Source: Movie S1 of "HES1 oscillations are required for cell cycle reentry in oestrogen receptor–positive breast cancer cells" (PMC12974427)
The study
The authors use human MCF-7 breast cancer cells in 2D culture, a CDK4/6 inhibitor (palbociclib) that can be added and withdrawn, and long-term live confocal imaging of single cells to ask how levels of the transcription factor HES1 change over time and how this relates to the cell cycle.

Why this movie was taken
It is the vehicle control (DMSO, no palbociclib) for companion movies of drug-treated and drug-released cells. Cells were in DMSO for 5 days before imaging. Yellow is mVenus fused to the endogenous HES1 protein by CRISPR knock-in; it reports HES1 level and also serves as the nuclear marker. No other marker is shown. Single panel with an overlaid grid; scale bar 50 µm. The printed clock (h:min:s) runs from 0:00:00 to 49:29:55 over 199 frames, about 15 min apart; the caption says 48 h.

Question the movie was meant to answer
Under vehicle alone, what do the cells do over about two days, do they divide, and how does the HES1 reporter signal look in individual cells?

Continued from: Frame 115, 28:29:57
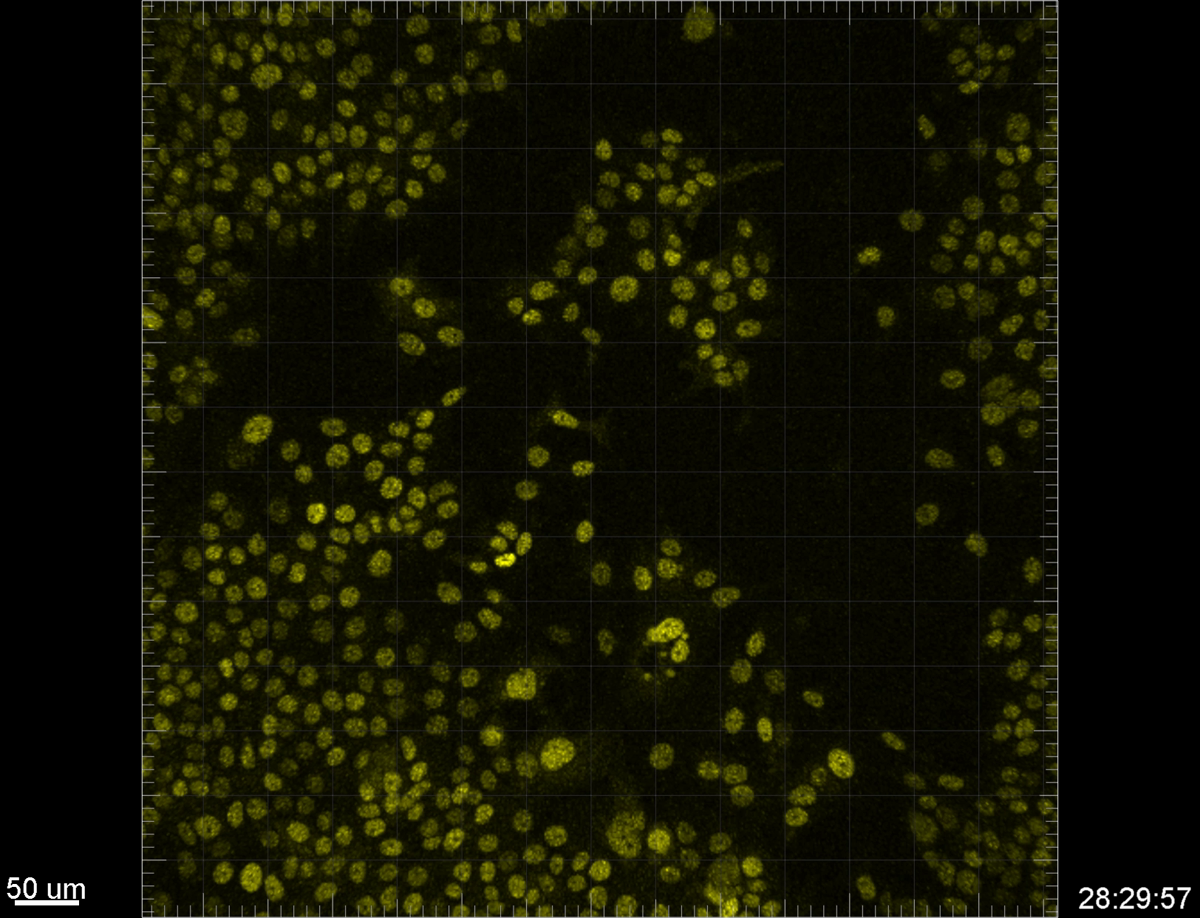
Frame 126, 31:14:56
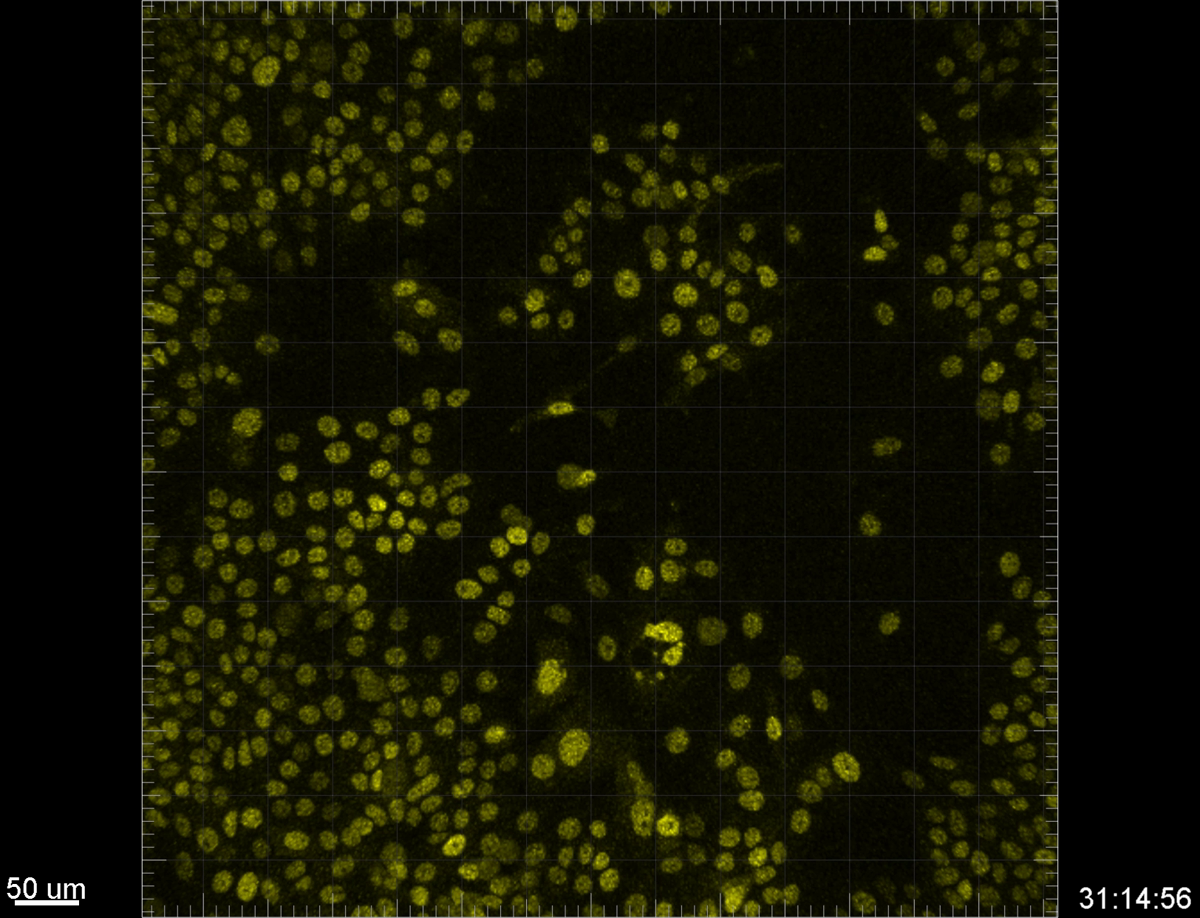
The vehicle-treated cells keep cycling. Between the central and right-hand islands, a dim, rounded solitary cell pinches at 29:00 and two small nuclei replace it by about 29:30, beside a HES1-bright neighbour. One daughter recovers far more HES1 signal and is nearly twice as bright as its sister by 31:15, though the dimmer one also looks smaller and may lie partly out of focus. At the lower-left island's edge, a nucleus loses its outline at 29:00 and HES1 spreads across a broad area, fitting envelope breakdown; two small nuclei there by about 30:15 are probably its daughters. In the loose chain above the vacuolated cell a rounded cell is starting to split, and just right of that cell another is a smooth ball, so both are in mitosis.

The daughter that was far brighter than its sister fades by about 30% by 29:30, so much of its excess was transient. Nuclear spreading after compaction or a focus change could explain this, as could HES1 turnover. The bright cell that rounded up at the top moves out of the field by 29:00, so its division cannot be followed.

The giant nuclei remain undivided, drifting outward. The vacuolated cell's nucleus stays lobed beside a faintly rimmed cavity. The lone elongated cell extends thin processes from both ends, as a migrating cell might.

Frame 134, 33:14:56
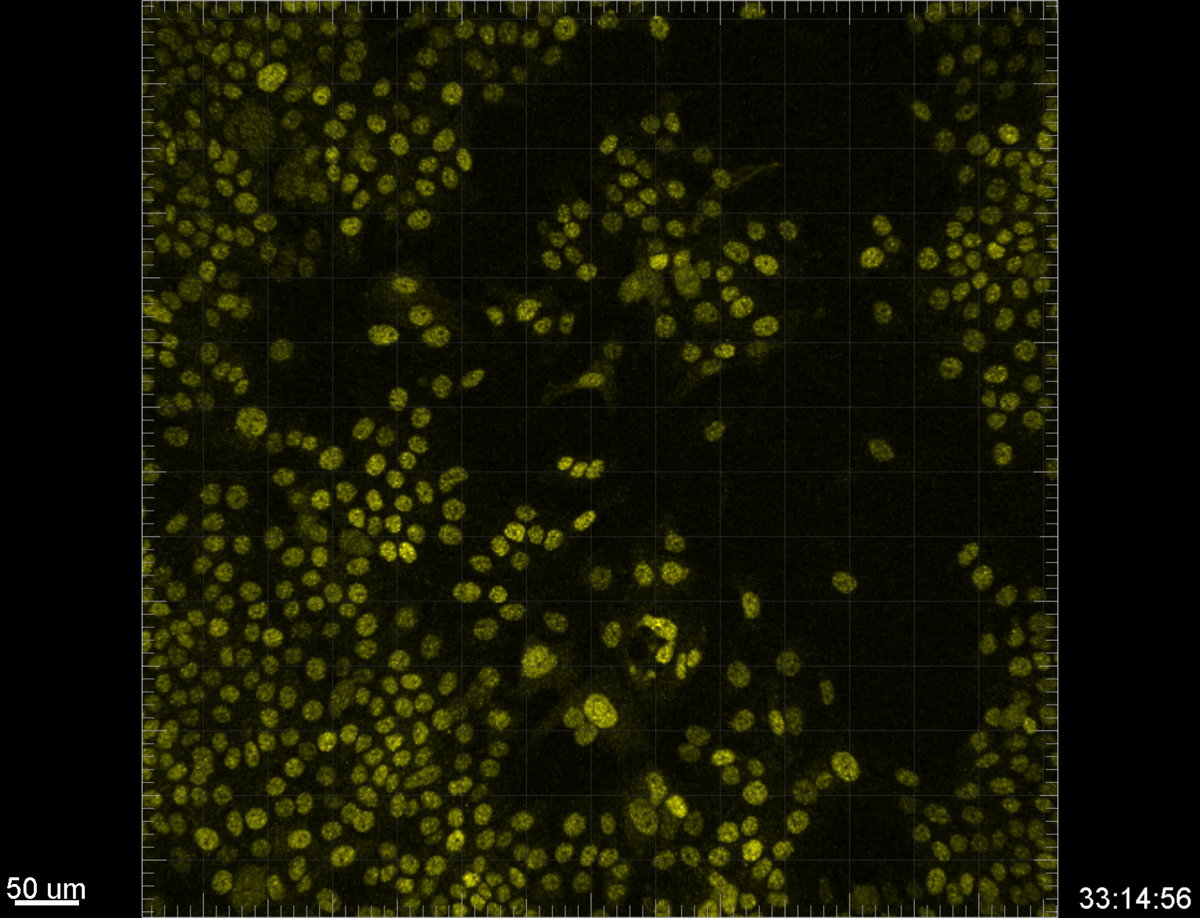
Under vehicle, the cells keep completing mitosis. Right of the vacuolated cell, the rounded cell splits at 31:45 and is replaced by two slender, parallel daughters by 32:15. The rounded cell in the chain above also completes its division by about 32:00. In a loose group higher up, the partner of a HES1-bright nucleus rounds, dims and becomes two small nuclei; by 33:00 all three sit in a row at similar brightness. HES1 therefore recovers within about an hour, probably through re-import and nuclear compaction, with new synthesis possible.

Beside an intact giant nucleus, a smaller neighbour becomes a dim ball by 32:30, then apparently two by 33:15. In the central island, a large nucleus loses its outline by 32:15 and HES1 is still diffuse an hour later; a second large nucleus nearby has blurred since 32:45. A giant nucleus in the upper-left island is sharp at 32:45 but spreads and dims by 33:00. All three probably entered mitosis, but their outcomes are unresolved.

The lone elongated cell moves toward the central island, extending several processes.

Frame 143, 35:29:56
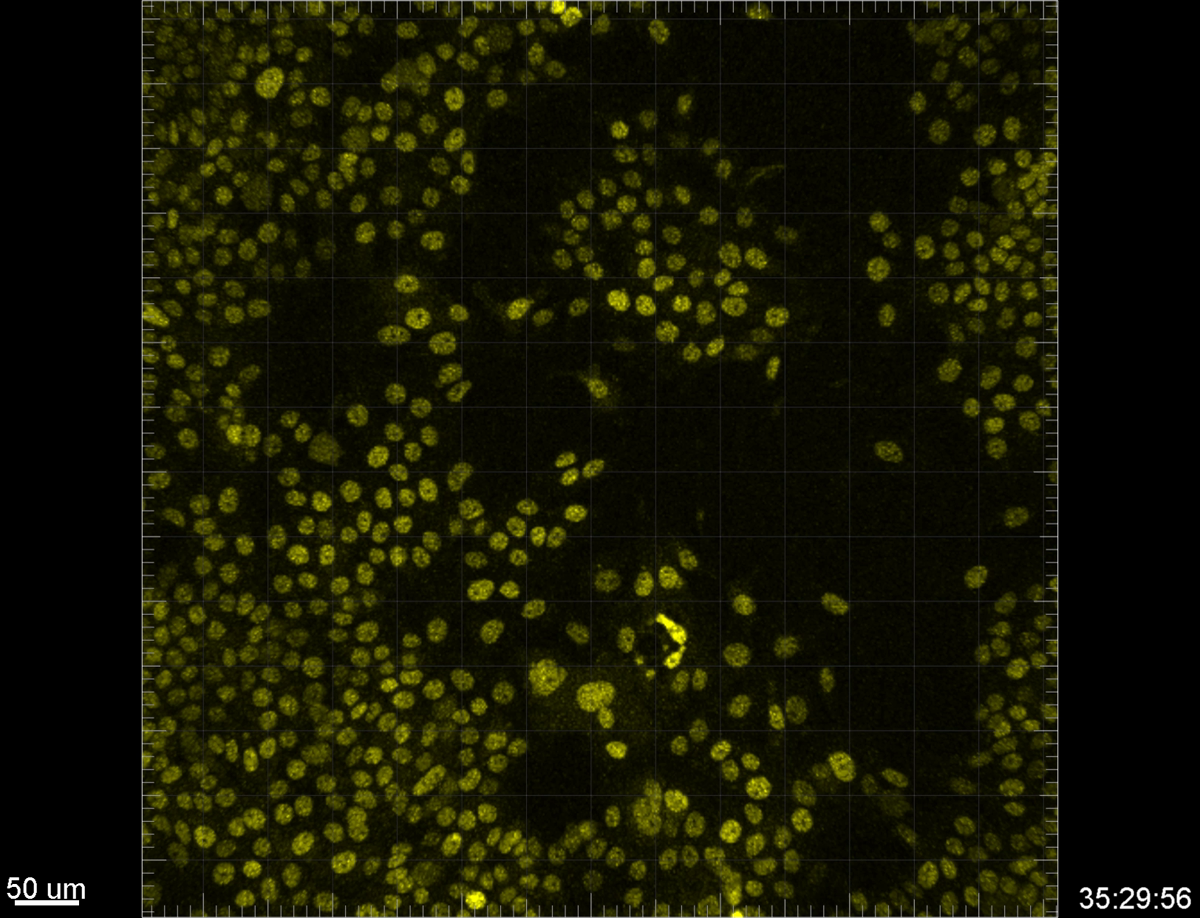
The vehicle-treated cells keep completing mitosis. In the central island, the two broad areas of diffuse HES1 persist until about 33:30 and give way to compact, sharply outlined nuclei by 34:30, so both blurred cells probably finished dividing, although their daughters cannot be assigned. The two faint daughters beside the giant nucleus become compact and brighter, then separate, supporting that division. At the tip of the lower-left island, a nucleus sharp at 35:15 is a broad, dim patch by 35:30, as at envelope breakdown. The spread giant in the upper-left island rounds into a single large disc by 33:45 and becomes lobed at 35:00 before its HES1 fades among small nuclei, so it too probably cleaved.

The vacuolated cell's nucleus is drawn into a crescent again, with satellite bodies still on the cavity rim. Its HES1 signal saturates from 34:30, although the cavity is smaller than its earlier 50 µm peak. Chromatin compaction, perhaps early death, seems at least as likely as new HES1 accumulation. Low in the lower-left island, another nucleus becomes compact and very bright by 35:15, probably also by condensation. The lone elongated cell shortens, apparently retracting its processes.

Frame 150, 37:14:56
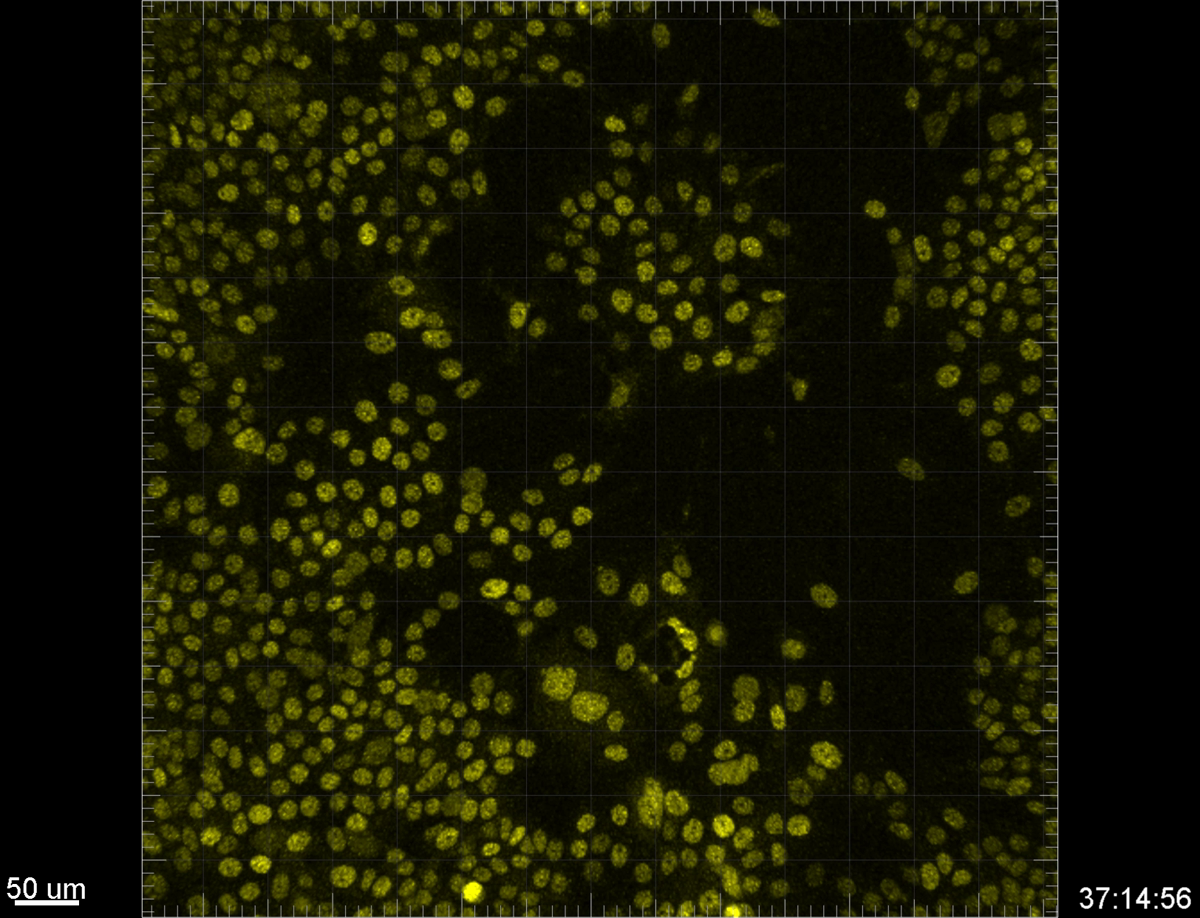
The vehicle-treated cells keep entering mitosis, now including a HES1-bright giant in the upper-left island. Its nucleus is sharp at 35:45 but loses its outline by 36:00, and HES1 is still spread over a broad area at 37:15. This abrupt dispersal fits envelope breakdown; over an hour without re-formed nuclei suggests a slow mitosis, perhaps because extra chromosomes are hard to align. The cell at the lower-left island's tip, by contrast, splits at 36:15, about 45 minutes after its HES1 dispersed. Left of the vacuolated cell, another nucleus loses its outline at 35:45, the cell rounds by 36:00, and two small nuclei replace it by about 37:00.

Just right of the vacuolated cell, a cell is a dim ball by 35:45, pinches into two lobes at 36:45, then shows one small bright body in a hazy halo at 37:15: late mitosis seems likelier than a dying cell, but both remain possible.

The vacuolated cell's nucleus stretches into a thinner, beaded arc as HES1 falls below saturation. This favours reversible compaction over the early death I suggested, although fragmentation remains possible. The two giant nuclei draw together within a shared haze of HES1, supporting one binucleate cell.

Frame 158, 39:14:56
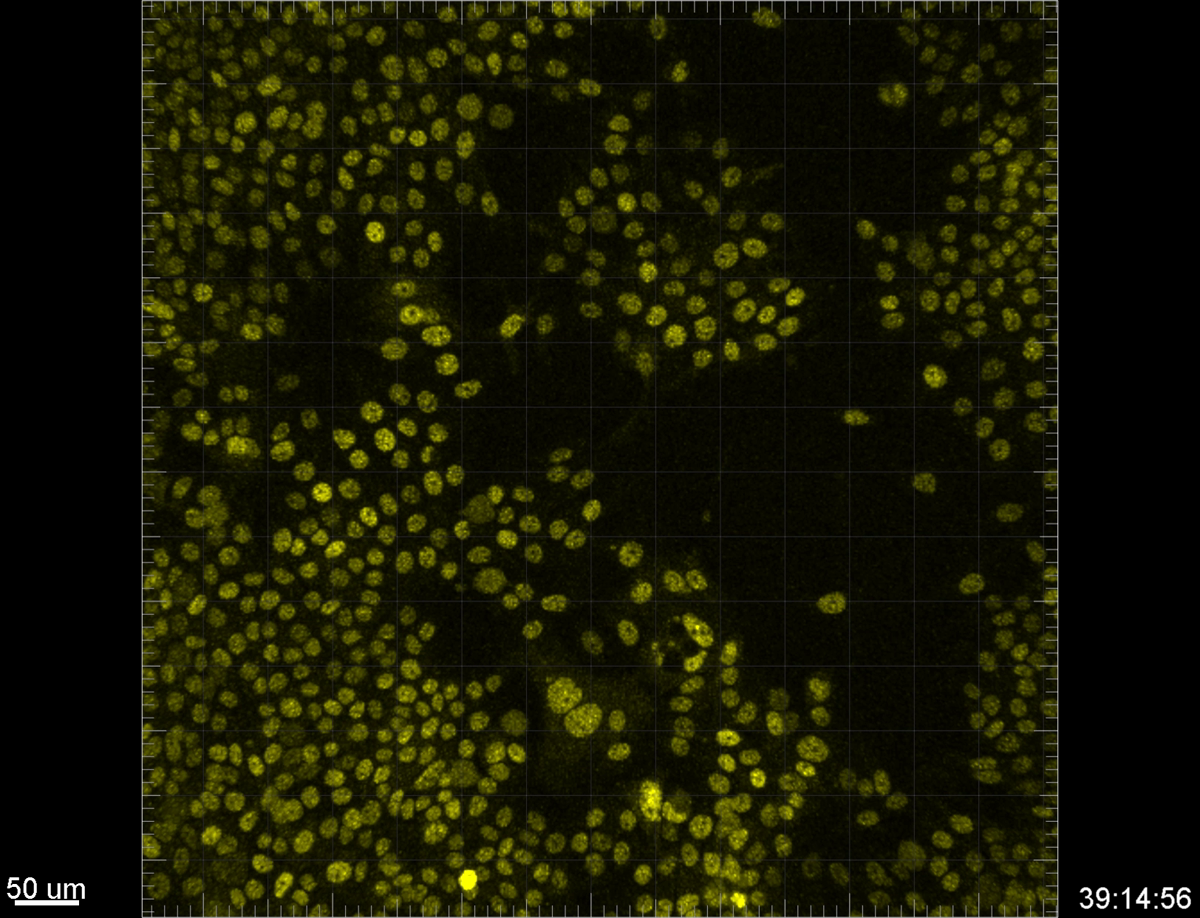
The vehicle-treated cells keep entering mitosis and scattering. At the lower-left island's edge, a HES1-bright nucleus stays sharp until 38:45, then is a broad, dim patch at 39:00. This repeats the abrupt drop seen before earlier divisions, so high HES1 again seems compatible with mitotic entry, though daughters have not appeared. In the upper-left island, the giant's HES1 stays dispersed until about 38:15, more than two hours in all, and then ordinary-sized nuclei occupy the area; slow mitosis remains plausible but its daughters cannot be identified.

Just right of the vacuolated cell, the halo condenses by about 38:15 into one compact, bright nucleus, which favours mitotic exit over death but leaves a second daughter unseen. A neighbouring rounded cell stretches at 38:00 and clearly divides, giving two nuclei by 38:15. The cavity contracts for a third time by 38:15, and the beaded nucleus recoils into separate lobes with satellites, again consistent with vacuole discharge.

The paired giants now touch but stay intact. The elongated cell moves into the central island's edge trailing a long process, while a solitary cell to its right migrates about 50 µm.

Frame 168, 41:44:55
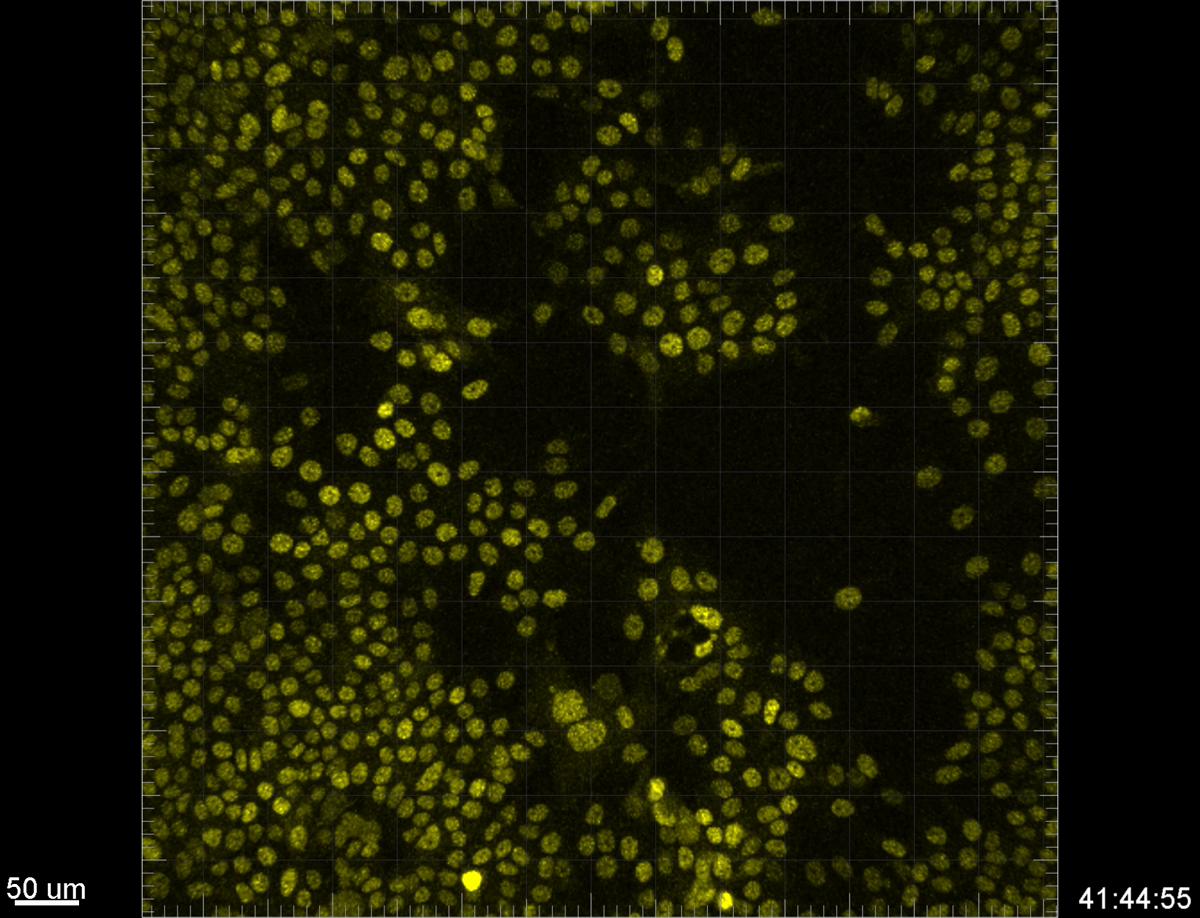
Under vehicle, the cells keep completing mitosis, now with clear re-formation of nuclei. At the lower-left island's edge, left of the vacuolated cell, two dim, rounded cells split between 39:45 and 40:00, and small nuclei replace both by about 40:30. One is the cell whose HES1 fell abruptly at 39:00, which supplies its missing daughters about an hour later. Beside the vacuolated cell, the compact nucleus left by the halo resolves into two by 39:45, side by side by 40:30, so that cell had divided too.

At the right-hand island's edge, an isolated HES1-bright nucleus is sharp at 39:30 and dispersed by 39:45, and two stacked nuclei occupy its place by 41:00. This is another case of high HES1 shortly before division, with a drop fast enough for envelope breakdown. In the chain below the upper-left island, one cell rounds by 39:30 and splits at 40:30; its neighbour's HES1 disperses at 40:15, and that cell gives small nuclei by 41:45. Lower in the chain, a nucleus becomes compact and very bright from about 41:15, probably condensing.

The paired giants remain undivided. The vacuolated cell's lobes stay around several dark compartments, perhaps vacuoles slowly refilling, while the elongated cell's long process shortens.

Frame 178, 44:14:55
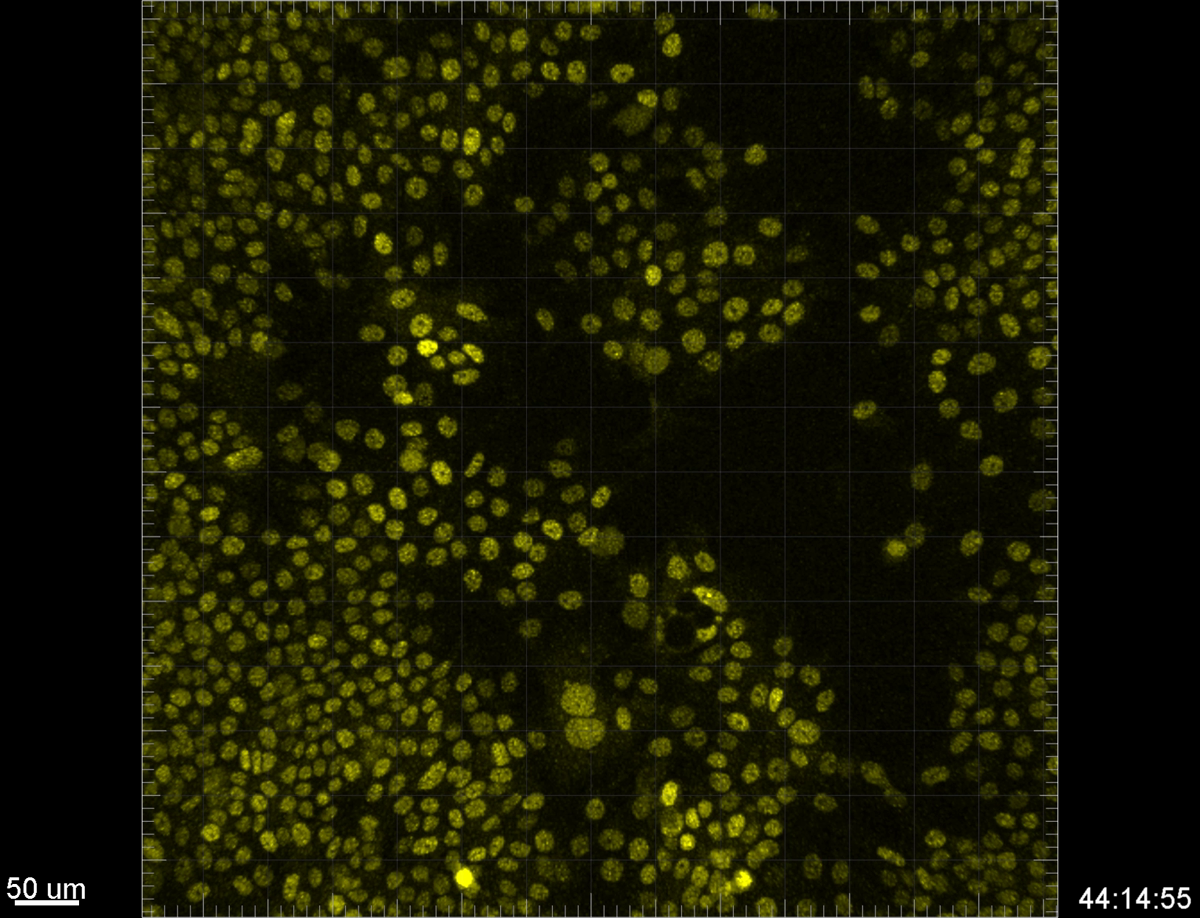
Under vehicle, the cells keep entering mitosis, and HES1-bright cells are again among them. The solitary cell left of the right-hand island has a sharp, bright nucleus at 42:15 and is a round, dim ball by 42:30, its total HES1 signal only about a tenth lower. It splits at 43:45; the daughters then overlap as one bright body beside an older, dimmer neighbour that did not divide.

The bright nucleus above the vacuolated cell stays sharp at 42:45, is dispersed by 43:00 and is a smooth round body at the lower-left island's tip by 43:30. It has not divided by 44:15, so mitosis is likely but unresolved. The cell just left of the cavity follows, dispersed and dim by 43:45.

At the lower edge of the central island, a HES1-bright nucleus beside the elongated cell loses its outline at 42:30, and its cell is a smooth ball that has still not divided at 44:15. Nearly two hours is long compared with the 45 to 75 minutes of several earlier divisions, perhaps because chromosome alignment is delayed. The elongated cell itself stays beside it as a faint shape, its process reduced to a haze. The paired giants stay intact. The vacuolated cell's dark compartments merge or enlarge into two clearer cavities, supporting slow refilling.

